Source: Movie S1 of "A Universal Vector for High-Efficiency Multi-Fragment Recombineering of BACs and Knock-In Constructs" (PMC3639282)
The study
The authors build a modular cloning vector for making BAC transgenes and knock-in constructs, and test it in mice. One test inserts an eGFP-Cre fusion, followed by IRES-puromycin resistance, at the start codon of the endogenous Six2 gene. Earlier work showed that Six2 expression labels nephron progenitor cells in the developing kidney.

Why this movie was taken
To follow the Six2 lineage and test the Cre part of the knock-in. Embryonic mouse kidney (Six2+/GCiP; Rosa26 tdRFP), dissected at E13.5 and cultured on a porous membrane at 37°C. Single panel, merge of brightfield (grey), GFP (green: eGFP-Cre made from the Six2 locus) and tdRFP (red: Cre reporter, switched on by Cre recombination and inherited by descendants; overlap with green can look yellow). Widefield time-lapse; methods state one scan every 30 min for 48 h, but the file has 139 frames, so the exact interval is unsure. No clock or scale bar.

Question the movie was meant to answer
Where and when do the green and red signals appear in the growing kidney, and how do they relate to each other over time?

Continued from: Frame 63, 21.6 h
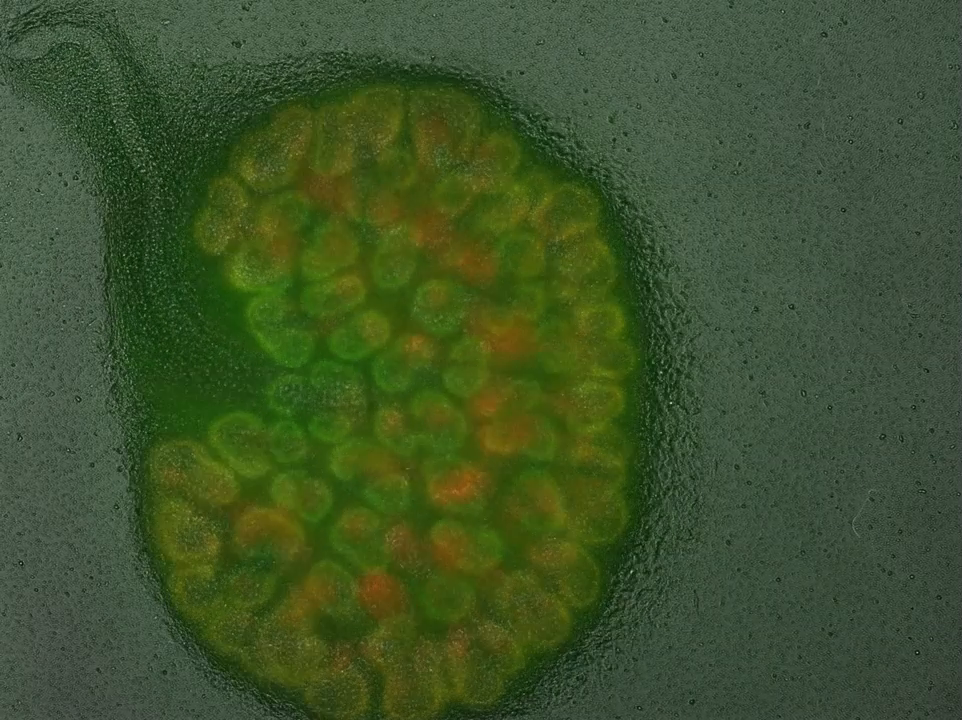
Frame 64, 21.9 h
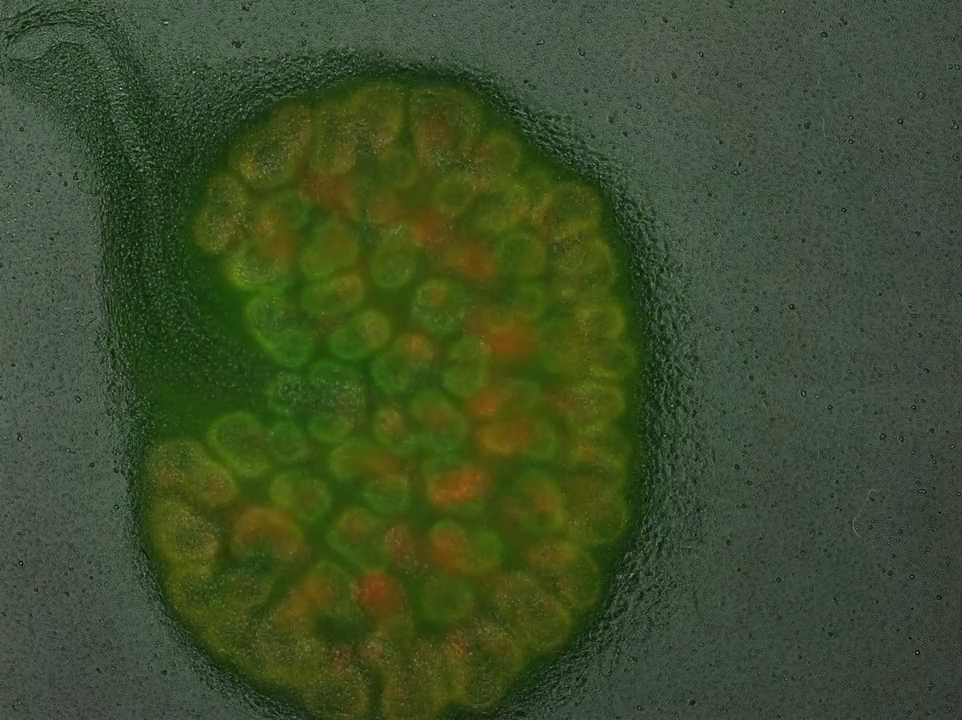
The kidney has kept its arrangement of progenitor caps and nephron-lineage cores, with no new branch, nephron or lineage step resolvable in about 20 minutes. Each tdRFP-rich core keeps its neighbours, the small eGFP-Cre-bearing lobules that appeared by 21.6 h are still there, and the seams between units have not measurably widened. The lobes just below the hilum may have edged outward very slightly, which would fit continued spreading, but the shift is close to frame-to-frame variation.

The caps and cores both look dimmer, but so do the ureter and bare membrane, so this does not show Six2 shutdown or loss of tdRFP. What persists despite that dimming is more informative: several interior units still have an eGFP-Cre rim beside an off-centre tdRFP-rich core. Their stability supports real tissue organisation, probably caps next to early nephrons, although widefield overlap cannot exclude units lying at different depths.

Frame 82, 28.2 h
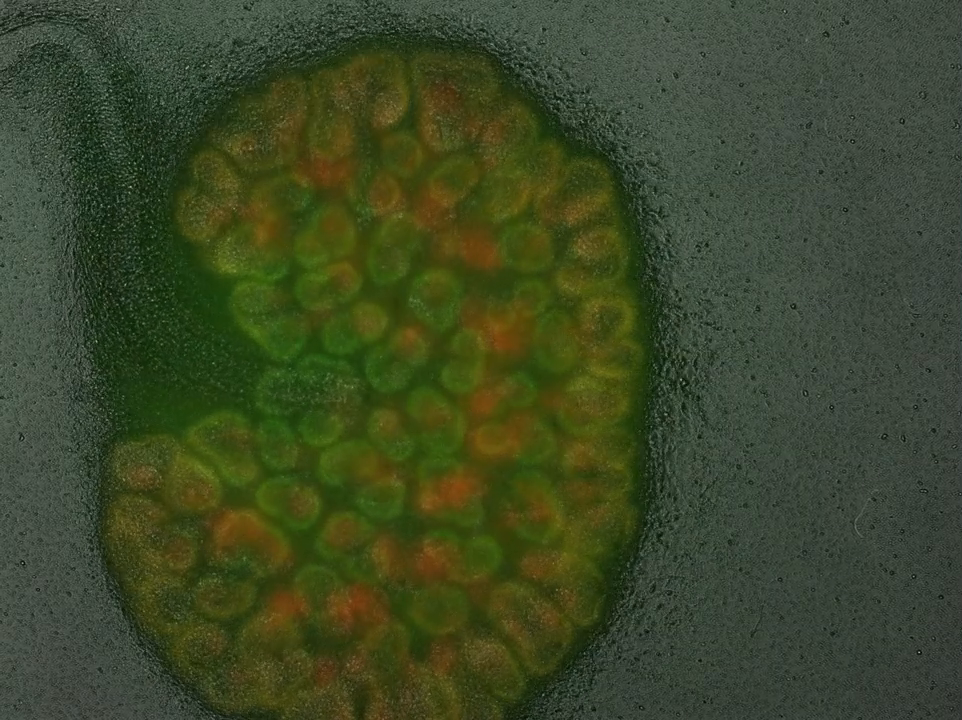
The kidney is forming more distinct subunits inside its peripheral progenitor lobes, the clearest hint so far of new nephron assembly. In the large lobes just below the hilum, faint tdRFP-bearing patches sharpen from about 23-24 h into small rounded bodies within fainter eGFP-Cre/tdRFP borders, and a separate ring is clear beneath them by 26 h. They persist and sharpen gradually, so a focus jump alone is unlikely. They are probably pretubular aggregates or renal vesicles, which in other kidneys condense beside bud tips as Six2 falls. One broad lobe also appears partitioned, as a branching tip would divide its cap, but the bud is unlabelled.

Spreading has become uneven: the lobes below the hilum and the upper pole advance steadily, carrying nearby cores outward, while the convex edge has almost stalled. Adhesion or stromal migration probably now differs around the margin. GFP-channel signal again dims over membrane and tissue alike, so it does not time Six2 shutdown.

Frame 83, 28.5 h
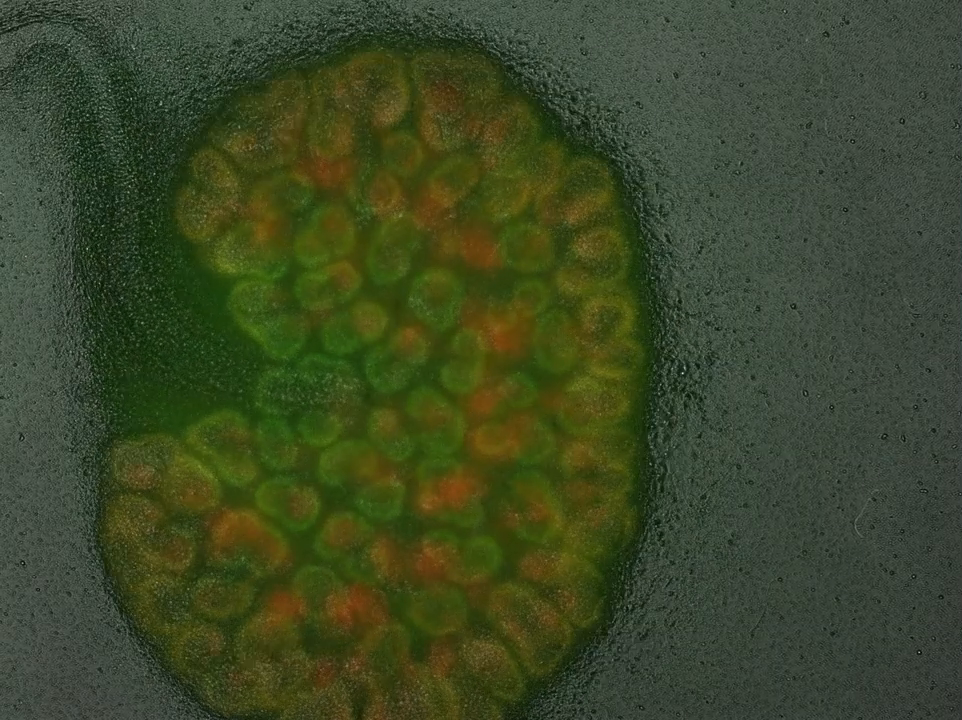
The kidney has kept its caps, early nephrons and outline essentially unchanged over these 20 minutes or so, with no resolvable new branch, nephron or change in Six2 activity. The lobes below the hilum have not measurably advanced, as expected if spreading there continues at its recent slow pace. Small differences in sharpness and brightness are within the usual frame-to-frame variation.

The rounded tdRFP-bearing bodies inside those lobes are still present, each within its eGFP-Cre/tdRFP border. Their persistence makes a passing focus effect less likely and fits stable cell aggregates, probably pretubular aggregates or renal vesicles, although no lumen or epithelial wall can be resolved to confirm this. Nearby, one unit keeps its eGFP-Cre rim around an off-centre tdRFP-rich body, so progenitors and their probable nephron descendants remain side by side. Widefield overlap still leaves open that the two lie at different depths.

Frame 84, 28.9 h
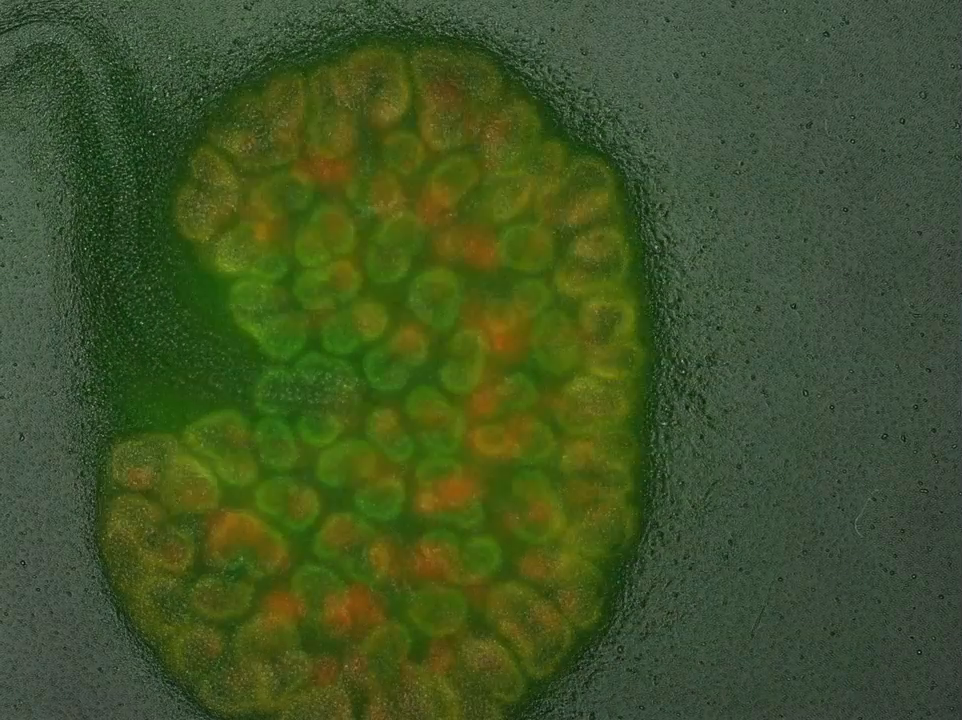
The kidney has kept its progenitor caps and early nephrons in place, with no new branch, nephron or outward advance resolvable in about 20 minutes. GFP-channel signal rises over the caps, but also over the hilum, the ureter and the membrane beside it, and tdRFP brightens over the organ by about a sixth. That is too broad and too quick for Six2 induction or new tdRFP, and it explains why the tdRFP-rich cores look less pure without any reactivation of Six2 in them.

Among the interior units, eGFP-Cre still outlines rounded or notched shells, many with a tdRFP-rich body to one side, so probable progenitors and their descendants remain neighbours. One unit toward the convex side looks ring-like in both frames, but its tdRFP alone forms a crescent, brightest along one side, and eGFP-Cre fills in the outline. That fits marked cells gathering beside a cap around an unlabelled bud better than a closed renal vesicle. The bodies in the lobes below the hilum persist but stand out less against the raised signal, so their outlines cannot yet be used to judge epithelial maturation.

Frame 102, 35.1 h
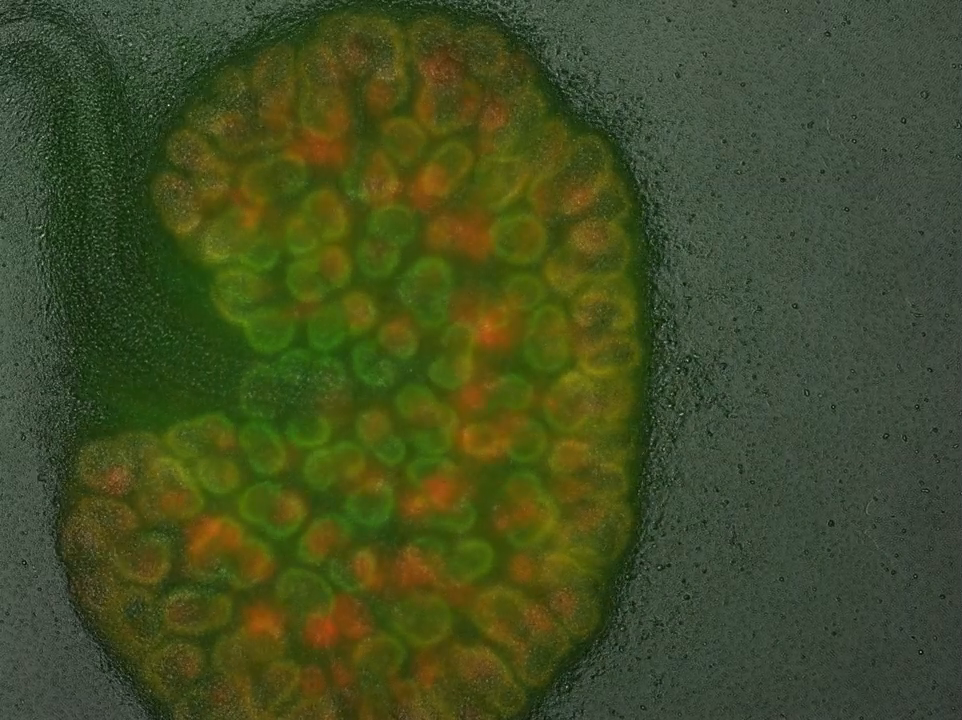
The kidney appears to be adding early nephrons within its peripheral lobes while their progenitor caps persist. In the lobes below the hilum, two tdRFP-bearing bodies gradually grow more distinct from their surroundings, and similar bodies stand out under the upper pole and convex cortex. The convex border has barely moved, so thinning by spreading is a weaker explanation there. These are probably pretubular aggregates or renal vesicles accumulating long-lived tdRFP as Six2 falls. GFP-channel signal also dims over the hilum and ureter, so Six2 shutdown itself cannot be timed.

Beside the hilum, one elongated eGFP-Cre shell pinches at its waist by about 31-32 h and becomes two rounded shells by 35 h, the pattern expected when a branching bud tip divides its cap, though the bud is unlabelled. The ring-like unit toward the convex side persists, its tdRFP still a crescent along one side of an eGFP-Cre outline, which favours a cap with marked cells beside it over a focus effect.

Spreading remains uneven: the upper pole and hilum-side lobes advance steadily, carrying nearby units outward, while central cores shift little.

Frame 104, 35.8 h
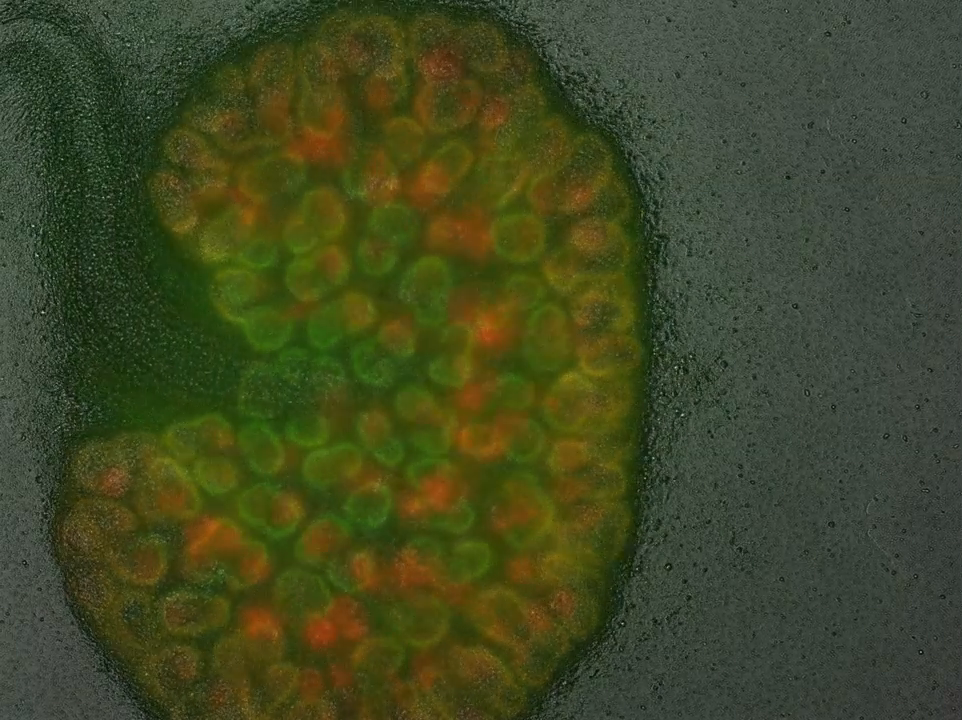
The kidney has held its arrangement of progenitor caps and early nephrons over these 40 minutes or so, with no new branch, vesicle or lineage step resolvable. The lobes below the hilum may have crept outward by a fraction of a percent, in line with their slow spreading, while the convex border and central cores stay put.

GFP-channel signal falls over caps, hilum and ureter together, so the dimmer caps do not show Six2 shutting down, and the purer-looking tdRFP cores do not show new commitment. A ring under the upper pole becomes clearer only at the end, more likely from imaging than from a cap forming so quickly.

The unit toward the convex side keeps its tdRFP crescent beside a dimmer centre, and several interior units keep an eGFP-Cre shell beside an off-centre tdRFP-rich body. This persistence supports stable early nephrons, probably pretubular aggregates or renal vesicles, next to surviving progenitors, although no lumen can be confirmed.

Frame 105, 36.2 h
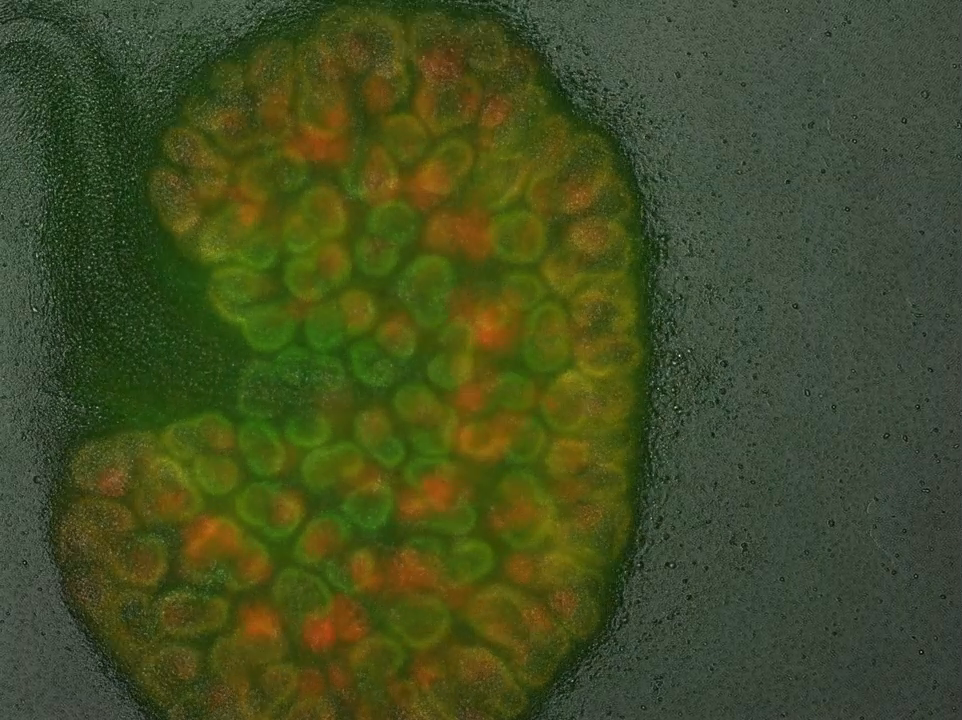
The kidney has kept its progenitor caps and early nephrons in place, with no new branch, vesicle or outward advance resolvable in about 20 minutes. GFP-channel signal rises over the caps, but also over the seams, hilum and ureter, so it reverses the last dimming without showing Six2 induction. The tdRFP-rich cores look less pure for the same reason. The tdRFP crescent toward the convex side and the eGFP-Cre shells beside off-centre tdRFP-rich bodies all persist.

Caps near the hilum and in the central kidney still show eGFP-Cre with little tdRFP, while convex cortical caps show both. Along cap outlines of similar eGFP-Cre strength, tdRFP stands out only about a quarter as much near the hilum as on the convex side, so GFP-channel background is not simply hiding it. I suggested at 10.1 h that the hilum-facing cells had recombined later; a day on, that delay alone is less convincing, since tdRFP should have accumulated. Less complete recombination among these progenitors is possible. Marked tissue stacked more thickly along the convex border could add to the contrast, and depth blur leaves the cause undecided.

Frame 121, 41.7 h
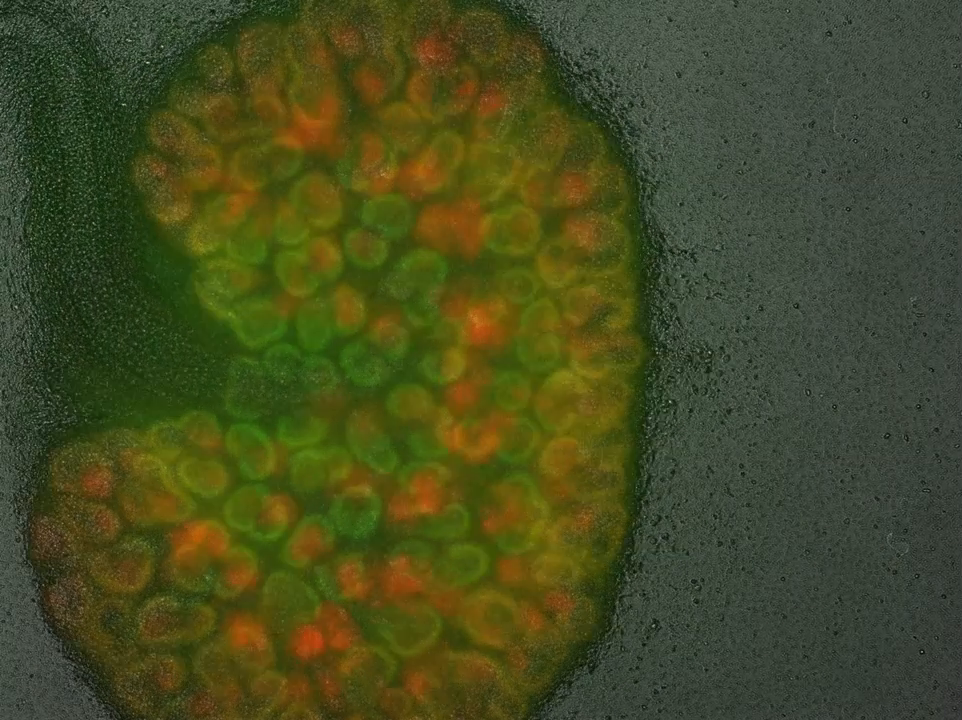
The peripheral lobes keep subdividing and adding probable early nephrons, while their progenitor caps persist. Below the hilum, a broad outer lobe gradually resolves into two rounded units separated by a seam. A tdRFP-bearing body becomes distinct in each, faint at first and clearer from about 39 h. This order fits a branching bud tip dividing its cap while some cap cells aggregate beside it as pretubular aggregates or renal vesicles. The bud is unlabelled, however, and thinning of this spreading lobe could also reveal existing bodies. Compact tdRFP bodies also sharpen under the convex cortex, where the border has hardly moved, so thinning explains those less well.

Spreading remains lopsided: the tissue of the lobe below the hilum advances steadily by about 3% of the organ's width and the upper hilar lobe somewhat less, drawing nearby units along, while central cores drift only slightly. The former ring-like unit toward the convex side now shows as an open tdRFP arc, curving more strongly, which argues against a closed vesicle. The mostly eGFP-Cre central caps persist, so marked descendants accumulate without visible exhaustion of progenitors.

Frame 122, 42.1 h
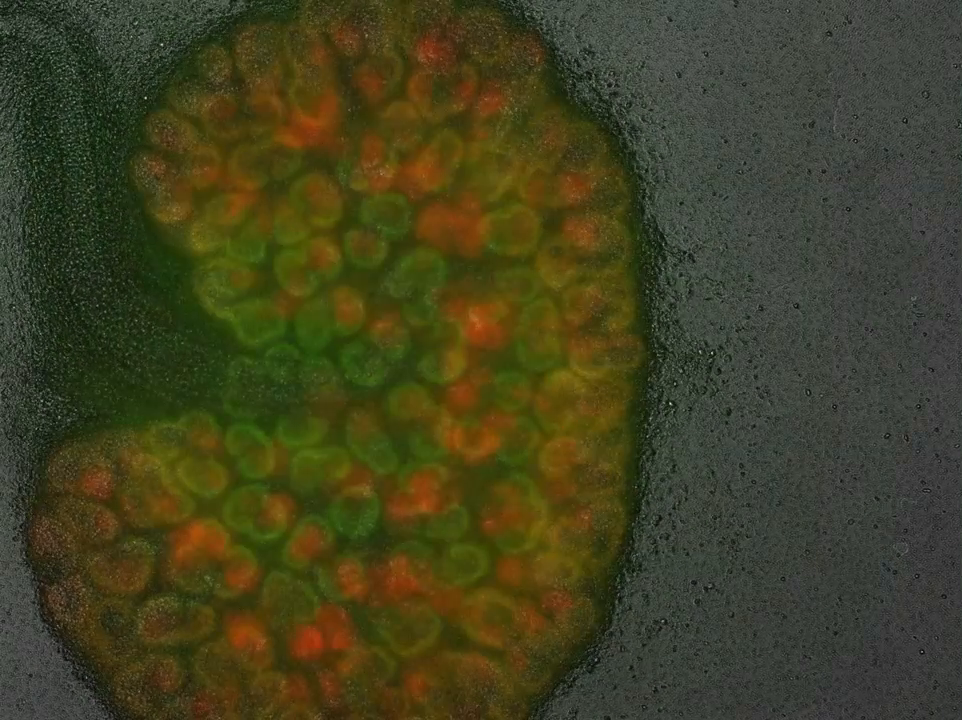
The kidney has kept its progenitor caps and early nephrons in place, with no new branch, vesicle or outward advance resolvable in about 20 minutes. The two units below the hilum and their tdRFP-bearing bodies persist, as expected if they are stable tissue. GFP-channel signal falls over caps, seams, hilum and ureter together, so it shows neither Six2 shutdown nor new commitment.

In several central units, the eGFP-Cre shell stays closed around most of the unit while one tdRFP-rich body sits against a single side. This one-sided layout fits nephrons forming locally beside a bud tip while the rest of its cap remains progenitor, although overlap through depth could mimic it.

The tdRFP arc toward the convex side keeps its open side: a curved, maturing nephron or marked cells around an unlabelled bud would fit equally well.

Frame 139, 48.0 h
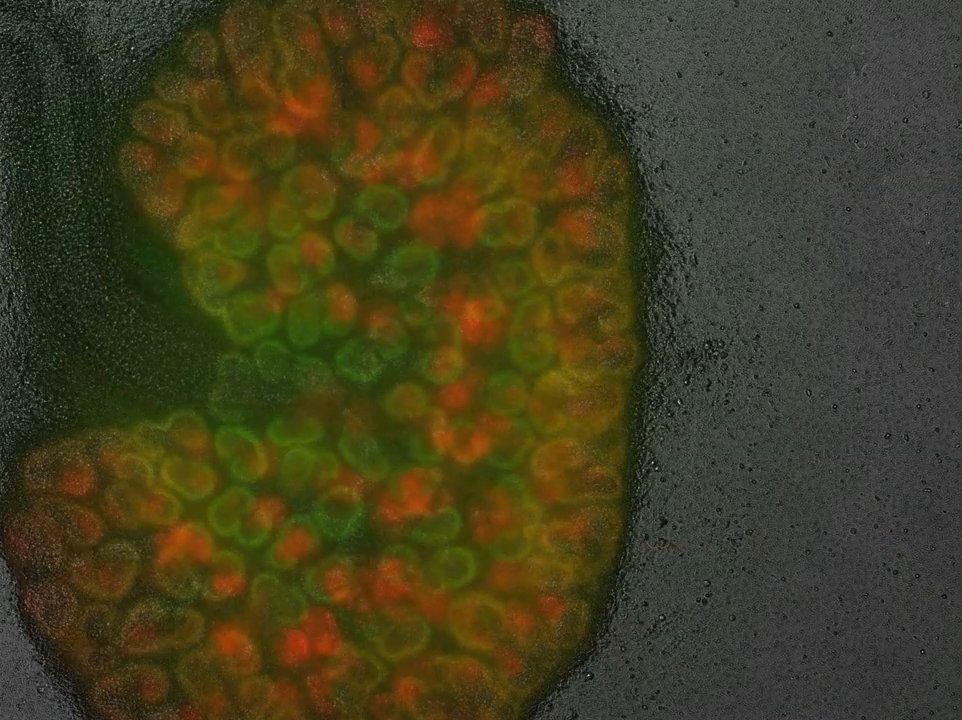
The kidney ends the culture still spreading from its hilum-side lobes and subdividing its progenitor caps. The lobe below the hilum advances steadily by about 4% of the organ's width and the upper hilar lobe by about half that. Nearby units are drawn along, while the convex border stays put, so adhesion or stromal migration probably still differs around the margin.

Just inside the lower lobe's hilar edge, one vaguely bounded unit gradually resolves into smaller, rounded eGFP-Cre/tdRFP-bordered lobules. That fits a bud tip dividing its cap, though thinning of this moving lobe could also expose existing borders. The tdRFP-rich bodies keep their places beside the caps. In the open, lobed arc toward the convex side, eGFP-Cre falls by about half relative to neighbouring caps while tdRFP holds, as expected if a marked structure is leaving the Six2-positive state, although a small shift in depth could contribute.

Central eGFP-Cre shells remain distinct even as GFP-channel haze falls over the hilum. After two days, Six2-locus activity thus still marks caps, with their probable tdRFP-marked descendants alongside, although no single cell could be followed between them.

